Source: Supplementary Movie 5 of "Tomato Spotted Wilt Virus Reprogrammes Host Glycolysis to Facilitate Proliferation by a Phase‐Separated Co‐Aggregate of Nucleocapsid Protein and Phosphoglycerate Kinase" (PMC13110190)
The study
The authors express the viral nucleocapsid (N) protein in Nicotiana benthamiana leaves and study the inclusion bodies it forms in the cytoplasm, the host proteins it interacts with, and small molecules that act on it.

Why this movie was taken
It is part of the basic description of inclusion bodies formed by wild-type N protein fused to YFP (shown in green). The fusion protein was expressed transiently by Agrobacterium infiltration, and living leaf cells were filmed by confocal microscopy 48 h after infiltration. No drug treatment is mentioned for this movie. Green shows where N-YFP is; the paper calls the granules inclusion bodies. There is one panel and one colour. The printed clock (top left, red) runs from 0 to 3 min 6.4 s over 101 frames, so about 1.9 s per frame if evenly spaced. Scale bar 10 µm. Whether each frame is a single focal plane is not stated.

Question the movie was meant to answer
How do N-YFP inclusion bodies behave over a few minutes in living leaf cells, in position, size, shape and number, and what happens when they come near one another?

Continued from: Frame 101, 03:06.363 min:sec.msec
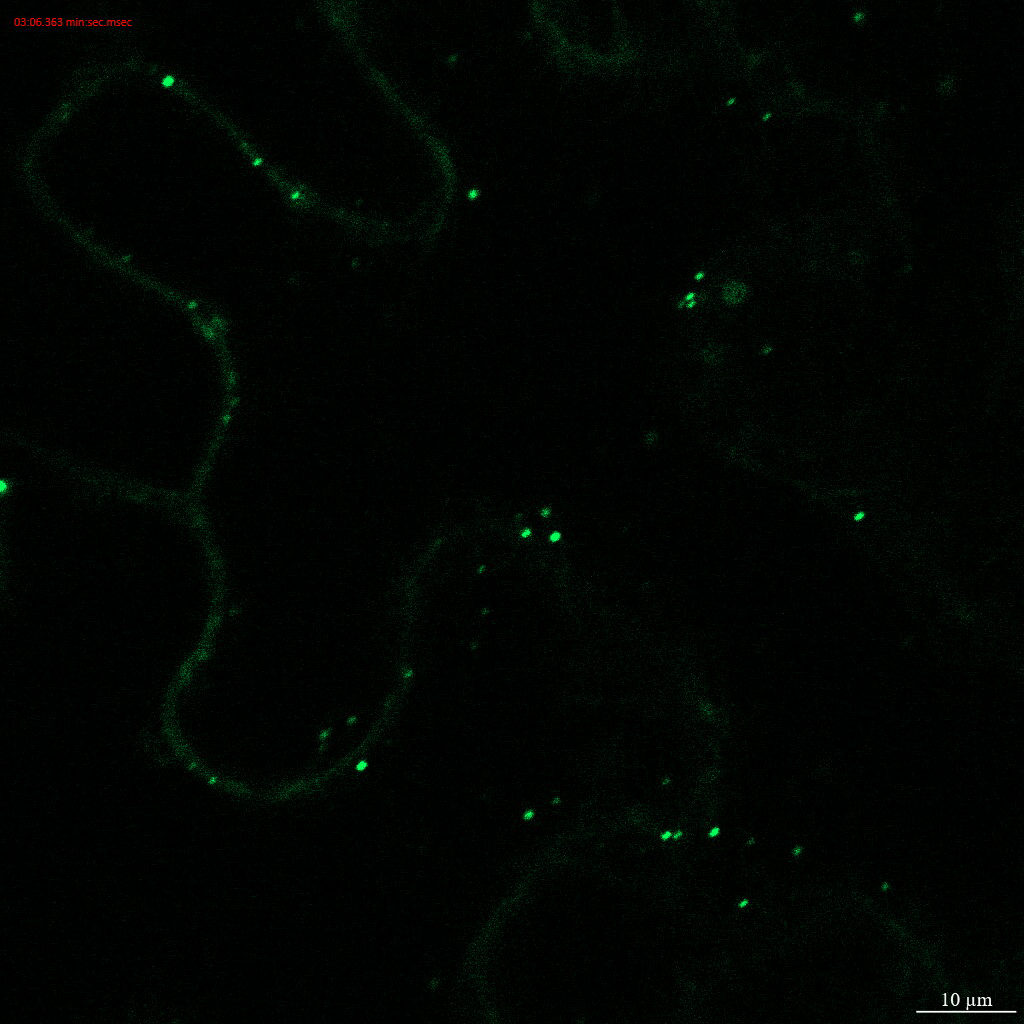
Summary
N-YFP divides between a dilute cytoplasmic pool and compact inclusion bodies about 1 µm across or smaller, both present from 0 s to 3:06. The bodies lie mostly in the thin cortical cytoplasm of what are probably epidermal cells, and each switches between parking and transport. Runs are mostly about 0.5–2 µm/s, peaking above 3 µm/s. In the right-hand cell a close pair travelled about 16 µm by 2:05 while a bright body nearby stayed parked. A strand seen at 1:16 apparently delivered two bodies in turn to the cortex by 1:31. This fits actomyosin-driven streaming with local tethering, as earlier work on this protein found (PMC4749231), but actin was neither labelled nor inhibited here.

Most encounters came apart: an enlarged, round body resolved into two by 1:42, bodies passed each other by 1:52, and resting pairs separated around 3:03–3:06. Two pairs, however, became single bodies and were not seen to split. Most disappearances look like loss of focus or exit from the field, not dissolution.

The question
Largely answered for position, partly for fusion. Bodies move intermittently and independently, and parked ones shift only about 1 µm, along with the cell outlines (compare 0 s with 3:06). No general growth, shrinkage or change in number is obvious, but bodies crossing the focal plane prevent a reliable count. Shapes stay compact, and elongated ones often prove to be two bodies.

Approach usually ends in stalling, passing or parting (1:42, 1:52, 2:48, 3:06). Two pairs probably fused. The central-lobe pair merged by 6 s into a rounder body that at first carried about the pair's combined signal; it narrowed and lost some signal over the next 20–30 s, but stayed single until it met another body near 2:40. The upper-row pair merged by 1:46 and kept its combined signal for about 26 s, until the body left the band near 2:12. Saturated cores and an unseen depth axis mean overlap is not fully excluded, and the pair that split by 1:42 shows how convincing a temporary merger can look, or that fusion can reverse.

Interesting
1. Bodies gather beside a stationary ring of N-YFP, about 3 µm wide, in the right-hand cell: none settled there in the first half minute, one by about 1:05, two by 1:42, and three from about 2:10 to the end. The ring may be cytoplasm around a plastid, making this a docking site. The gathering is fairly certain, its cause is not. Plastid, ER and actin markers with z-stacks would test it.

2. Anchoring is selective: one body stays parked while others stream past (1:52–2:14), and parked bodies later depart. Individual tethers, perhaps at ER–plasma membrane contacts, could explain this. The behaviour is fairly certain, the tether a guess. Actin depolymerisation, dominant-negative myosin XI and contact-site markers could separate tethering from transport.

3. Some pairs merge within a frame or two, while others reorient about 1 µm apart without rounding up (2:48–3:03). A surface barrier, a shared track, or contact that is only apparent could keep the latter apart; confidence is moderate for the behaviour, low for the mechanism. In the same study's FRAP movie, the bleached centre of a much larger N-YFP body partly refills, so material inside such a body is mobile; whether that holds for these small ones is untested. Photoconverting one partner, filmed in fast volumes, would show whether contact leads to exchange.

